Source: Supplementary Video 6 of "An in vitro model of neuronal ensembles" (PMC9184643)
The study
The authors grow dissociated hippocampal cells from E17-18 mouse embryos on a non-adhesive PDMS mold, where they self-organize into spheroids that can interconnect (a "MoNNet"). They image calcium to study activity within and between spheroids, and test synaptic and ion channel blockers.

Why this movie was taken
It is the control for the drug tests. According to the paper, control samples received only the solvent, DMSO. Neurons express the calcium sensor GCaMP6f from the synapsin promoter (grey, brighter when calcium rises, a proxy for activity). Left panel, "Before": baseline; right panel, "After": the same sample after treatment (1 h in these experiments). The rounded bright bodies are spheroids. Wide-field fluorescence at 37 °C, recorded at 30 frames per second for about 5 min; only a subset is shown, and the printed clock runs from 0 to about 140 s. Scale bar 500 µm. The culture age is not stated for this movie.

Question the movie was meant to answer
How does calcium activity within and across spheroids compare before and after the control treatment?

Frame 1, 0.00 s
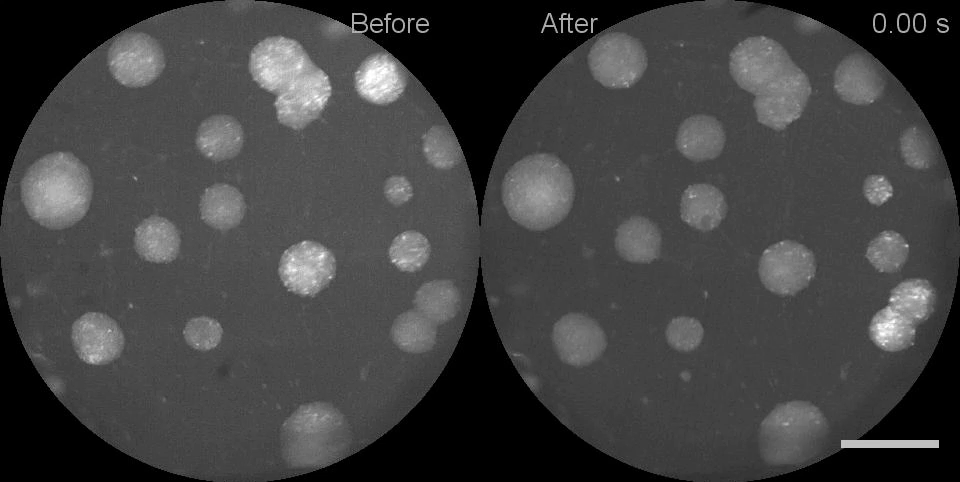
Dissociated hippocampal neurons have gathered here into about seventeen main spheroids, most roughly 150-400 µm across, some touching or fused in pairs. Within such a spheroid, neurons wire up through recurrent synapses, and axons can bridge to neighbours. When a neuron fires, voltage-gated channels, along with NMDA receptors at active synapses, admit calcium, and GCaMP6f brightens within tens to hundreds of milliseconds. Recurrent excitation can recruit most of a spheroid into one burst. Any bridging neurites are too thin or dim to identify reliably here, so coupling must be judged from timing. The solvent should block neither synapses nor channels, so the control mainly asks how activity drifts over an hour without a drug. DMSO is not wholly inert, though: in hippocampal slices, a few hours at 0.05% lowered CA1 firing (PMC3960278).

At this instant, the spheroids are in different states. Before treatment, the fused upper pair, its neighbour near the rim and a central spheroid are bright with many bright, cell-sized spots, probably caught in population bursts. After treatment those are dimmer, while the touching pair farther along the same rim glows and several others show only scattered bright cells. The two recordings share a clock but not a moment, so this mismatch probably reflects burst phase rather than an effect of DMSO. One frame also cannot separate calcium from differences in sensor expression or focus; repeated rises and falls will.

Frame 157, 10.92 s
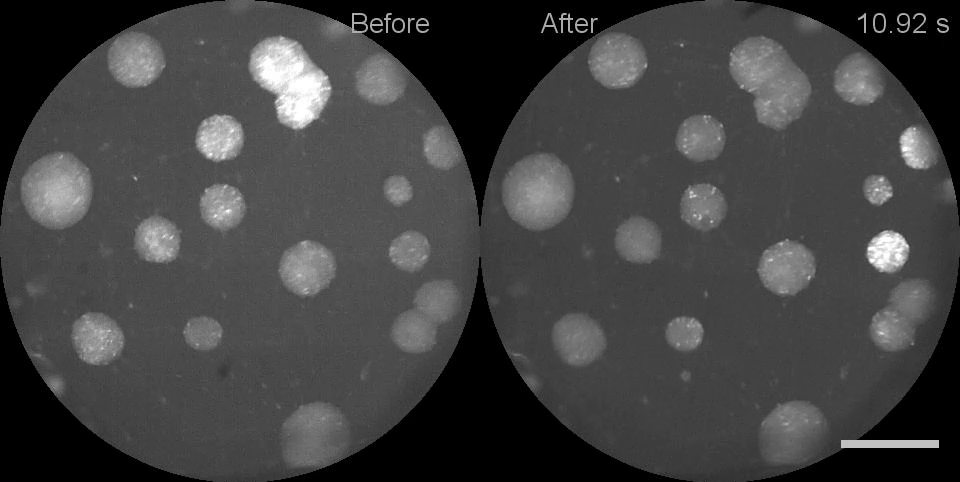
The spheroids burst on separate schedules, with each local circuit recruiting its own neurons and then falling quiet. Before treatment, both members of the fused pair are already active, dim slightly until about 2 s, then climb together from about 3 s and glow intensely by 5-8 s. Excitation crossing their contact, or drive shared by both, would look like this. Meanwhile their neighbour near the rim and the central spheroid fade over several seconds. One small spheroid on the other side steps up by 4.5 s and keeps climbing, while two near it begin only around 10 s. The rim spheroid and the tiny one beside it peak together near 1.1 s and about half a second apart near 5 s, hinting at coupling or common input.

After the DMSO control, the touching pair fades, its rim-side member by about 3-5 s and its partner from about 7.5 s, as the single spheroid just above it and one at the rim light up. So bursting and desynchrony persist after an hour. These multi-second glows outlast GCaMP6f's response to one spike, so they probably reflect sustained or repeated firing; fading probably combines synaptic depression, potassium currents and calcium extrusion. Reversal within the same spheroids rules out expression differences as the main cause.

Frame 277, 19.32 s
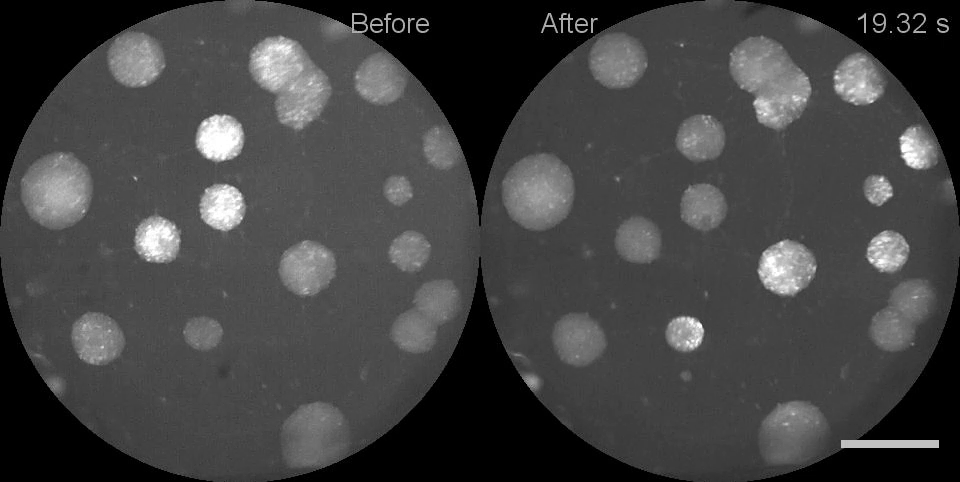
Excitation now recruits a different set of spheroids while earlier bursts wind down. Before treatment, three neighbouring spheroids to one side of centre brighten over the same few seconds, the first already climbing by 10 s and the others from about 11 s. All dip slightly near 17.9 s, then step up by 19.3 s. That shared timing suggests connecting axons or a common input, though this one episode cannot exclude coincidence. The fused pair decays unequally, its lower member dimming further, so contact does not make the two one circuit.

After the DMSO control, that lower member brightens mostly at one edge by 19.3 s while its partner stays dim, again pointing to separable circuits. A small spheroid ignites within about a second near 14 s, but mainly in the half nearer the central spheroid; its other half brightens only a little. The abrupt start fits recurrent recruitment past a threshold, and the lasting asymmetry probably means that inhibition or weaker wiring holds the other neurons back. Near the centre, a larger spheroid also climbs over several seconds, so solvent-treated circuits still generate local, staggered bursts.

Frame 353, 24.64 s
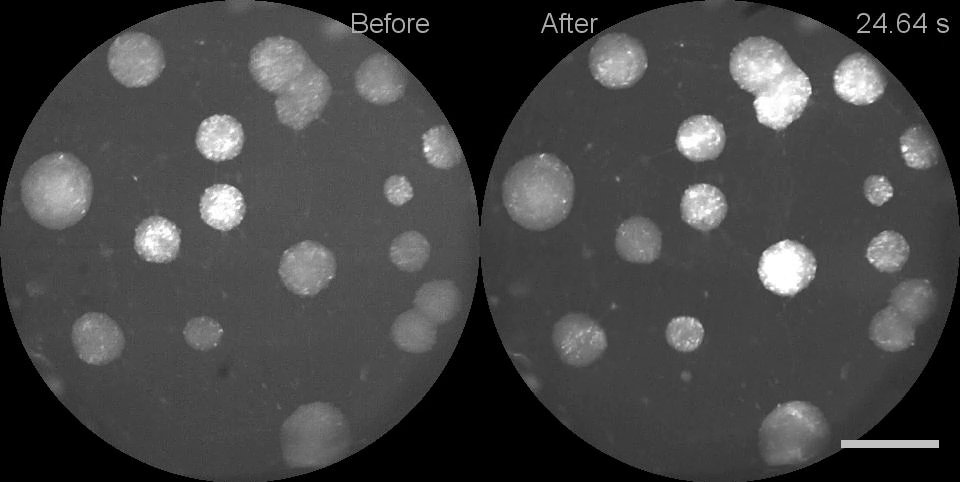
After the DMSO control, neurons move from sparse firing to population bursts shared by several spheroids, in two abrupt steps. In the two small spheroids just off centre, scattered cells and streaks brighten from about 20-21 s. The fused pair's edge activity subsides by 21.8 s; then both its members and their neighbour near the rim rise within about 0.3-0.6 s near 22 s. At 24.4-24.6 s, the lower and upper members and both small spheroids step up within about 0.3 s of each other. Jumps this tight fit spikes carried by axons between circuits already close to threshold, or a common input. The fused members were separable earlier, so their coupling probably depends on how excitable each side is. Faint strands leaving the pair and the small spheroids are probably neurites, but the third member of the baseline trio stays dim, so any shared drive is selective. The larger central spheroid stays intensely active.

Before treatment, the trio slowly decays. The rim spheroid pulses near 20.7 and 23.8 s, and its tiny neighbour peaks about a second after each. This fits loose coupling, but the tiny one fires every few seconds anyway, so chance pairings are expected.

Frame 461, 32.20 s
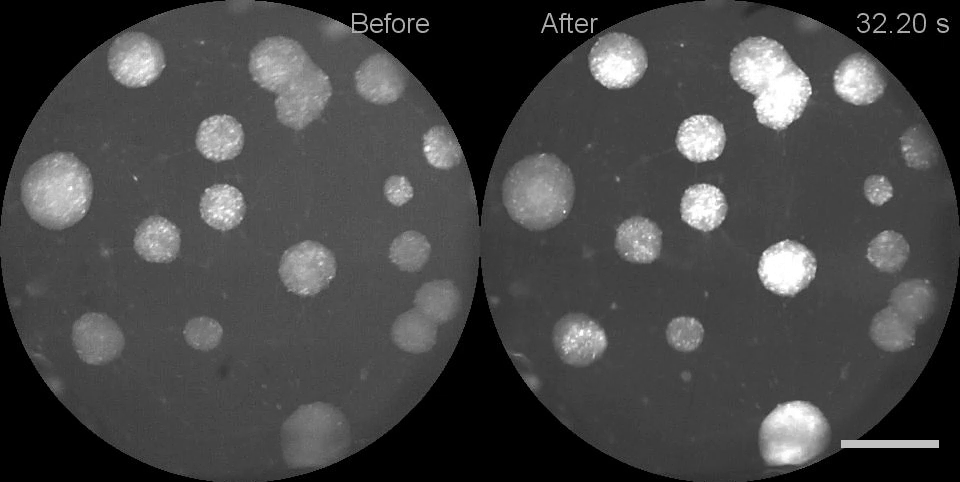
After the DMSO control, the large spheroid at the rim nearest the scale bar goes from local to whole-population activity. Neurons along its inner edge were already active at 24.6 s and, flickering, stay the main bright patch until 31.6 s; then its inner and outer parts ignite together within about 0.6 s. A long local phase and then abrupt recruitment suggests that inhibition or weak coupling held the focus in check until recurrent excitation crossed a threshold. Many cells in the lower-left spheroid and in the trio's previously dim third member begin to brighten about half a second earlier, while the right-rim spheroid has been dimming. This argues against an illumination change and allows selective shared drive, but one coincidence proves no connection.

Before treatment, the large left spheroid and its upper neighbour rise together from about 25 to 27 s, sag briefly, and climb again, which suggests shared drive, while the trio fades. Staggered bursting is therefore seen in both recordings, although more spheroids are strongly active at once in this stretch after DMSO.

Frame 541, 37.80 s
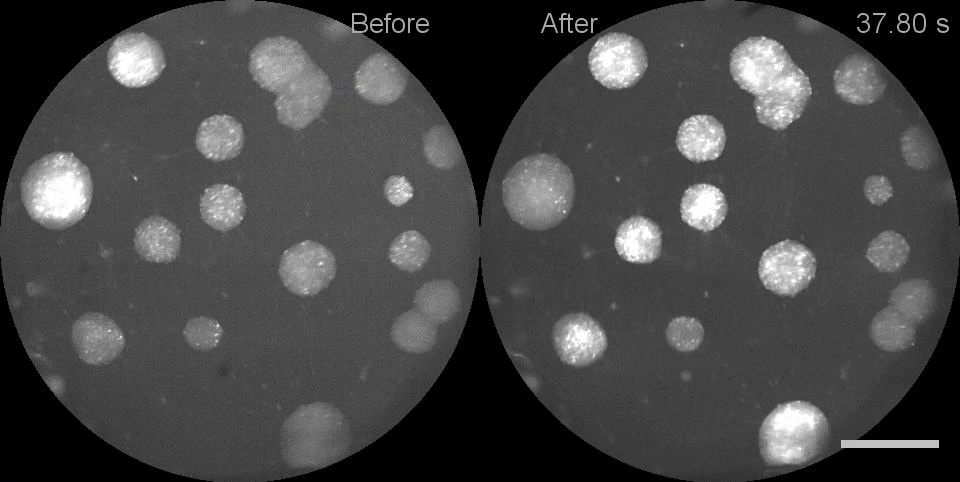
After the DMSO control, the trio's third member finally joins the population burst. Its neurons fire sparsely until 33 s, then most brighten between about 33 and 35 s and stay active. This is roughly 10 s after its two partners, far longer than axonal or synaptic delay, so any input from them probably had to build up or wait for local excitability to recover. At baseline the three rose within a few seconds of each other, so the same circuits can apparently shift their relative timing.

Meanwhile the larger central spheroid, the fused pair and its rim neighbour decline, with a clear drop from about 33 to 35 s. The pair's lower member again dims further than its partner, as at baseline. The lower-left spheroid steps up near 36.5 s, so burst termination is local.

Before treatment, the large left spheroid and its upper neighbour again step up together, by 34.2 s, strengthening the case for shared drive. The rim spheroid falls quiet, yet its tiny neighbour fires again by 37.8 s, which weakens the case for tight coupling.

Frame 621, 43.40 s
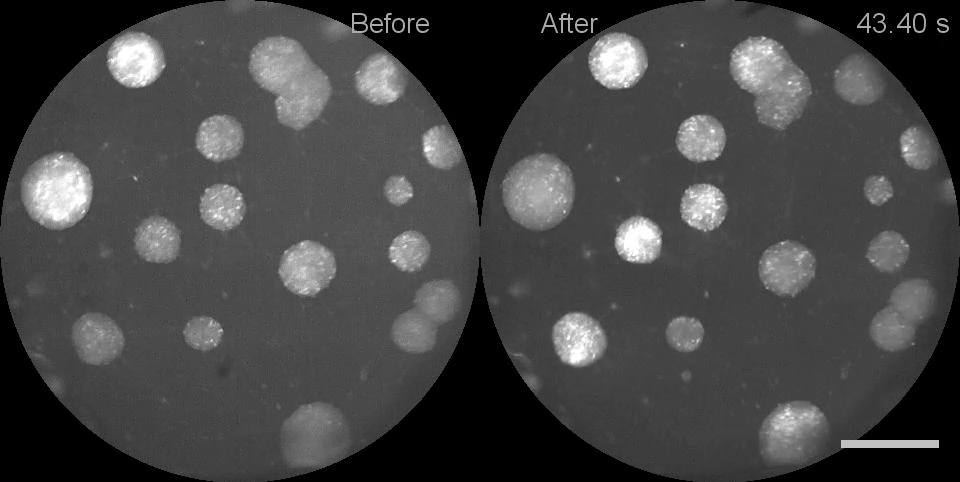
After the DMSO control, several bursts end on their own schedules. The trio's first two members fade, but the late-starting third stays intensely active. Each burst probably runs down through local fatigue, such as synaptic depression and potassium currents, so late recruitment brings late termination. The larger central spheroid falls back to scattered active cells, and the fused pair's lower member again dims more than its partner. In the large spheroid near the scale bar, activity shrinks back toward the inner side where it began, as if those neurons sustain the burst. The upper-left spheroid peaks near 40.6-41.4 s and the lower-left one stays active, so bleaching or dimmer illumination cannot explain the fading.

Before treatment, the right rim spheroid pulses near 39.5 and 43 s. Its tiny neighbour peaks just after the first pulse, but it fires every few seconds, so this could be coupling or coincidence.

Also before treatment, the upper-left spheroid intensifies by 39.8 s, and the fused pair's rim-side neighbour, quiet since its early burst, gains activity by 43.4 s, starting another burst.

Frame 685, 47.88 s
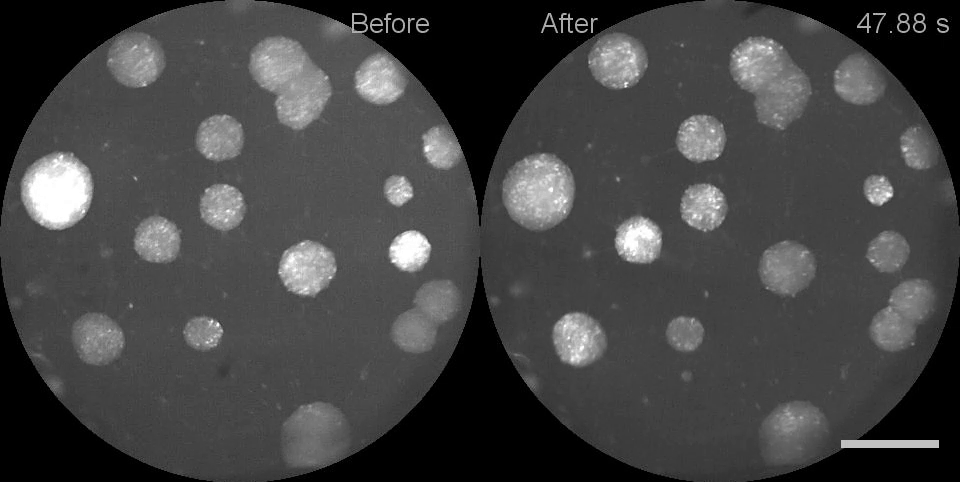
The same large left spheroid is now bursting in both recordings. After the DMSO control, its neurons fire only in scattered cells until 44.2 s, then most join within about 0.6 s. Activity peaks by 45.6 s and drops back by 46.5 s, yet nearly the whole body stays brighter than before ignition. So the burst relaxes without ending, probably because inhibition or early synaptic depression trims recurrent drive without breaking it. Before treatment, its burst, already long-running, builds further to 47.9 s, as recurrent drive apparently outpaces synaptic depression and potassium currents. Its upper neighbour, which earlier stepped up with it, fades by 46.5 s, so any shared drive does not bind their endings.

Also before treatment, the small right-hand spheroid below the tiny one climbs strongly between 45.6 and 47.9 s, while a small lower one flares mainly on one side, then subsides.

In both recordings, the right rim spheroid brightens by about 46 s and its tiny neighbour peaks 1-2 s later. Because the tiny one fires so often, this pairing remains weak evidence for coupling.

After DMSO, the upper-left and lower-left spheroids wane by 47.9 s.

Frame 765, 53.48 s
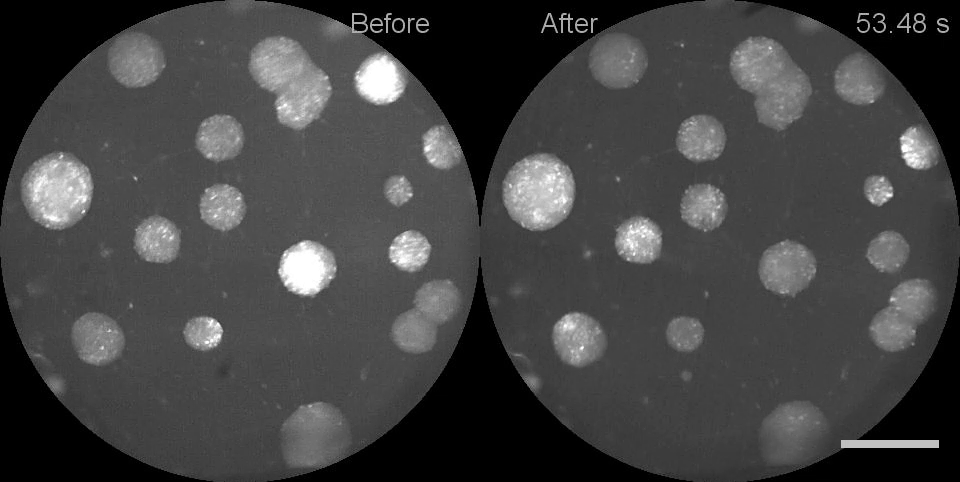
Before treatment, the central spheroid re-enters a strong population burst. Its neurons, climbing gradually since about 42 s, go from moderate activity at 48 s to an intense glow by 52 s that still holds at 53.5 s, so recurrent drive has probably recovered from earlier synaptic depression. The fused pair's rim-side neighbour surges at 48.7 s, sags, then ignites more strongly between 51.5 and 53 s. The right rim spheroid peaks at those same two moments but fades after each. Two matched rises suggest shared input or coupling, with local excitability deciding burst length. The tiny neighbour also rises near both, at about 47.9 and 52.4 s, though it fires often enough for this to be chance. Meanwhile the small spheroid below it drops sharply by 49.8 s, and the large left spheroid's long burst finally wanes by 53.5 s.

After the DMSO control, the right rim spheroid brightens by 48.7 s and stays active, whereas the upper-left one falls nearly quiet by 49.8 s. The large left spheroid's continuing burst strengthens again near 49 s, while the trio's third member slowly declines. Staggered, local bursting therefore persists in solvent.

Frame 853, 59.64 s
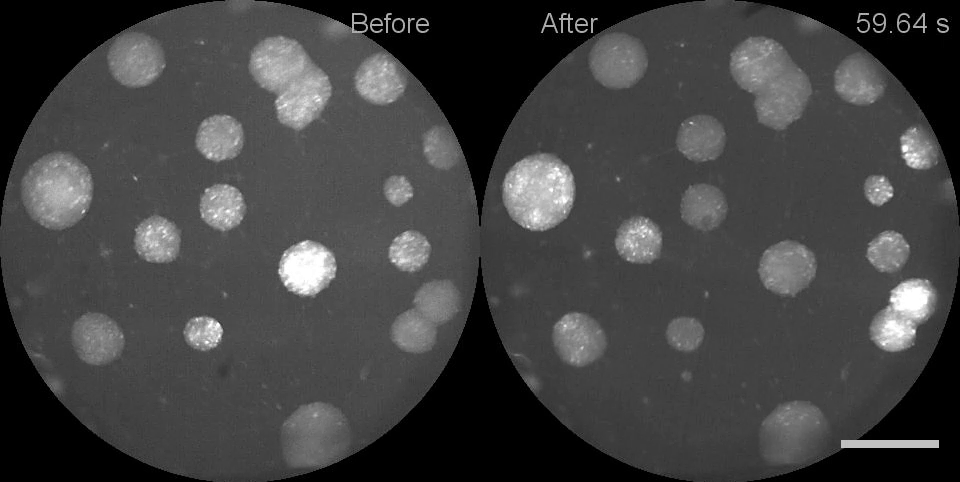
After the DMSO control, the touching pair at the right rim starts a second burst, having stayed dim since its opening glow faded. Its rim-side member begins to brighten by 54.6 s and is intense by 56.6 s, while its partner shows only scattered active cells until 58.2 s, then ignites within about half a second. That order fits excitation crossing the contact, but the lag of 3-4 s far exceeds synaptic delay, so the partner's neurons probably had to accumulate drive before recurrent firing took hold. The small spheroid just above gains scattered active cells at 54.6-55.4 s, possibly sharing input. The large left spheroid continues its burst, while the trio's first two members fall nearly quiet.

Before treatment, this touching pair stays dim. The central burst persists, but the fused pair's rim-side neighbour fades from 54.6 s, and the right rim spheroid is quiet by 57.7 s, so similar onsets again end separately. The fused pair's lower member flares at one edge around 55.4-56.6 s without recruiting its partner as strongly.

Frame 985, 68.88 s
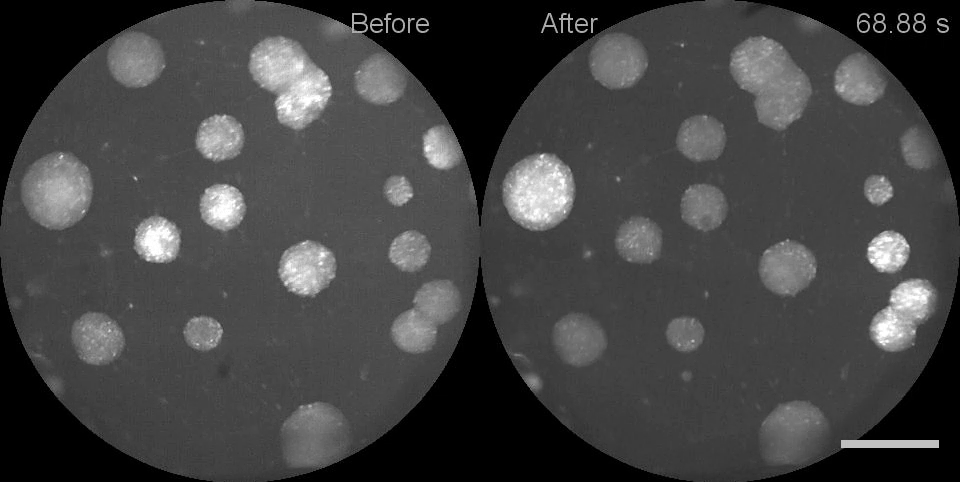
After the DMSO control, the burst in the touching right-hand pair is followed by activity in the small spheroid just above. That spheroid's scattered active cells give way to a broad, sustained burst by 64.4 s, while the pair stays active but slowly declines. The same order opened this recording, which favours drive from the pair. At baseline, though, this spheroid burst while the pair stayed quiet, so it can also ignite alone. The large left spheroid sustains its burst, while the right rim and lower-left ones fall quiet by about 64 s, so endings remain local.

Before treatment, the fused pair's lower member, which earlier flared only at one edge, now recruits most of its neurons: a small focus at its lower edge, active near 63-65 s, is followed by activity across most of the body between 65 and 67 s, probably as recurrent drive crosses threshold. The trio re-ignites unequally: the third member is strongly active by 64.4 s, the second steps up near 65.5 and 69 s, and the first responds weakly at those moments. This fits selective shared input. The central burst subsides, probably through synaptic depression and potassium currents.

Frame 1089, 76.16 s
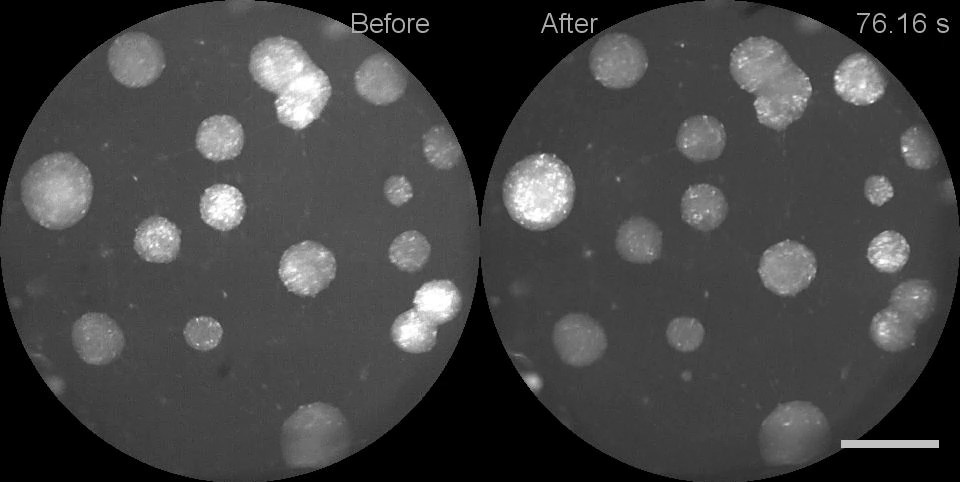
Before treatment, the touching right-hand pair, quiet until now, bursts. From about 70 s, a few cells light up near the contact in both members and on the lower member's far side; then both bodies ignite within about 0.3 s at 72.2 s. Spikes crossing a contact between two circuits already near threshold, or an input common to both, could do this. The 3-4 s lag seen after DMSO is therefore not a fixed property of the junction. From about 75 s the lower member dims ahead of its partner, so a shared start does not bring a shared end. The small spheroid just above stays quiet through this strong baseline burst, which weakens my earlier inference that the pair drives it. The right rim spheroid, rising from 71.4 s, peaks as the pair ignites but falls by 73.6 s, while the fused pair's upper member intensifies to join its partner. The trio's third member winds down.

After DMSO, the fused pair's rim-side neighbour climbs gradually into a strong burst. Scattered cells also activate in the right rim spheroid, the fused pair and the trio's first two members by 75-76 s, possibly early recruitment. The large left spheroid surges again at 73.6-75 s, so its recurrent drive is renewed within one long burst.

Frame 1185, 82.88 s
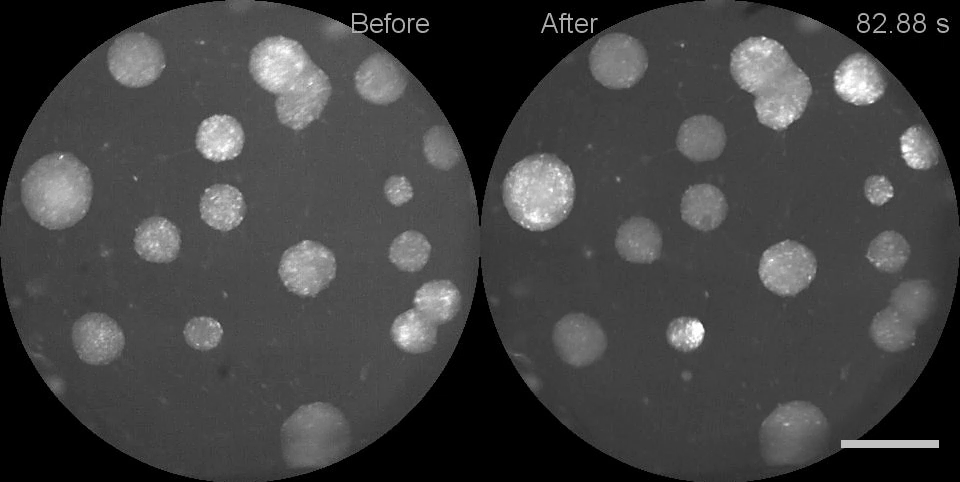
After the DMSO control, the right rim spheroid turns its scattered firing into a population burst by 77.3 s, peaks near 78.4-80.6 s and is waning by 82.9 s. Its strongly active neighbour, beside the fused pair, keeps climbing until about 80.6 s, so the two may share drive, but the tiny spheroid does not follow. The fused pair then brightens modestly, while the trio's first two members quieten, so their scattered firing was not early recruitment. The large left spheroid surges again at 78.4-79.5 s and then relaxes. The small lower spheroid ignites by 81.8 s, again mainly in the half that lit during its first burst, probably because inhibition or weak coupling confines activity to a more excitable side.

Before treatment, the trio's first member steps up by 77 s and again near 80 s as the second wanes, so these circuits can alternate. The touching pair runs down, and the far side of its lower member stays active longest. The fused pair's lower member again dims further than the upper.

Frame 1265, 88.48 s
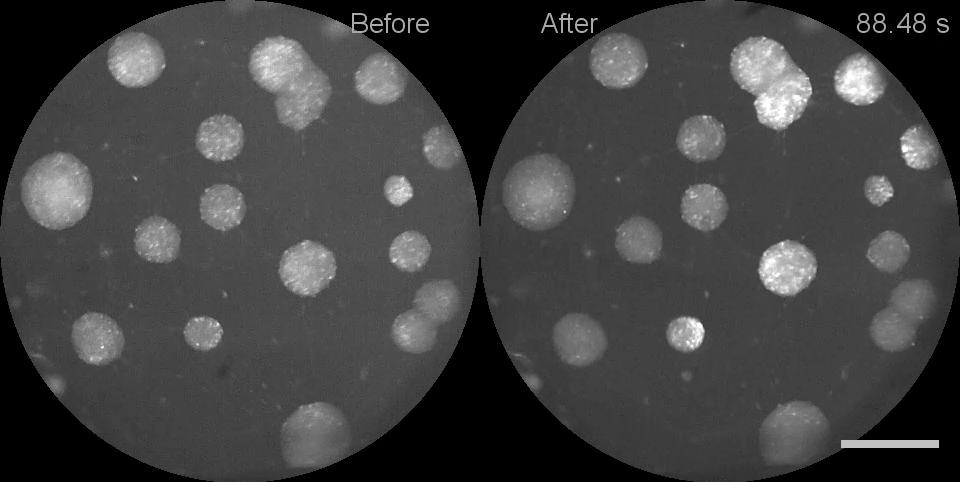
Before treatment, the right rim spheroid fires two brief population bursts, at 83.2 and 86.5 s, and falls back within about one to two seconds of each. It pulsed about 3 s apart near 21-24 s too, so that spacing may reflect how quickly its synapses and excitability recover. The lower-left spheroid flares with the second burst, then subsides. The tiny neighbour peaks about 1.5-2.5 s after each, but it fires every few seconds, so this remains weak evidence for coupling. The touching pair and the trio's first member run down.

After the DMSO control, the large left spheroid's burst, sustained for about 40 s, ends: most neurons drop out between 83.7 and 84.8 s, leaving scattered active cells that then fade, as if recurrent drive fell below threshold. The fused pair's lower member builds from a bright lower edge to most of its body by 87.6 s and outshines its partner, so it is not always the weaker side. The central spheroid climbs steadily, while the right rim spheroid, its upper neighbour and the distant small lower one all re-brighten from about 86.5-87 s, by shared drive or coincidence.

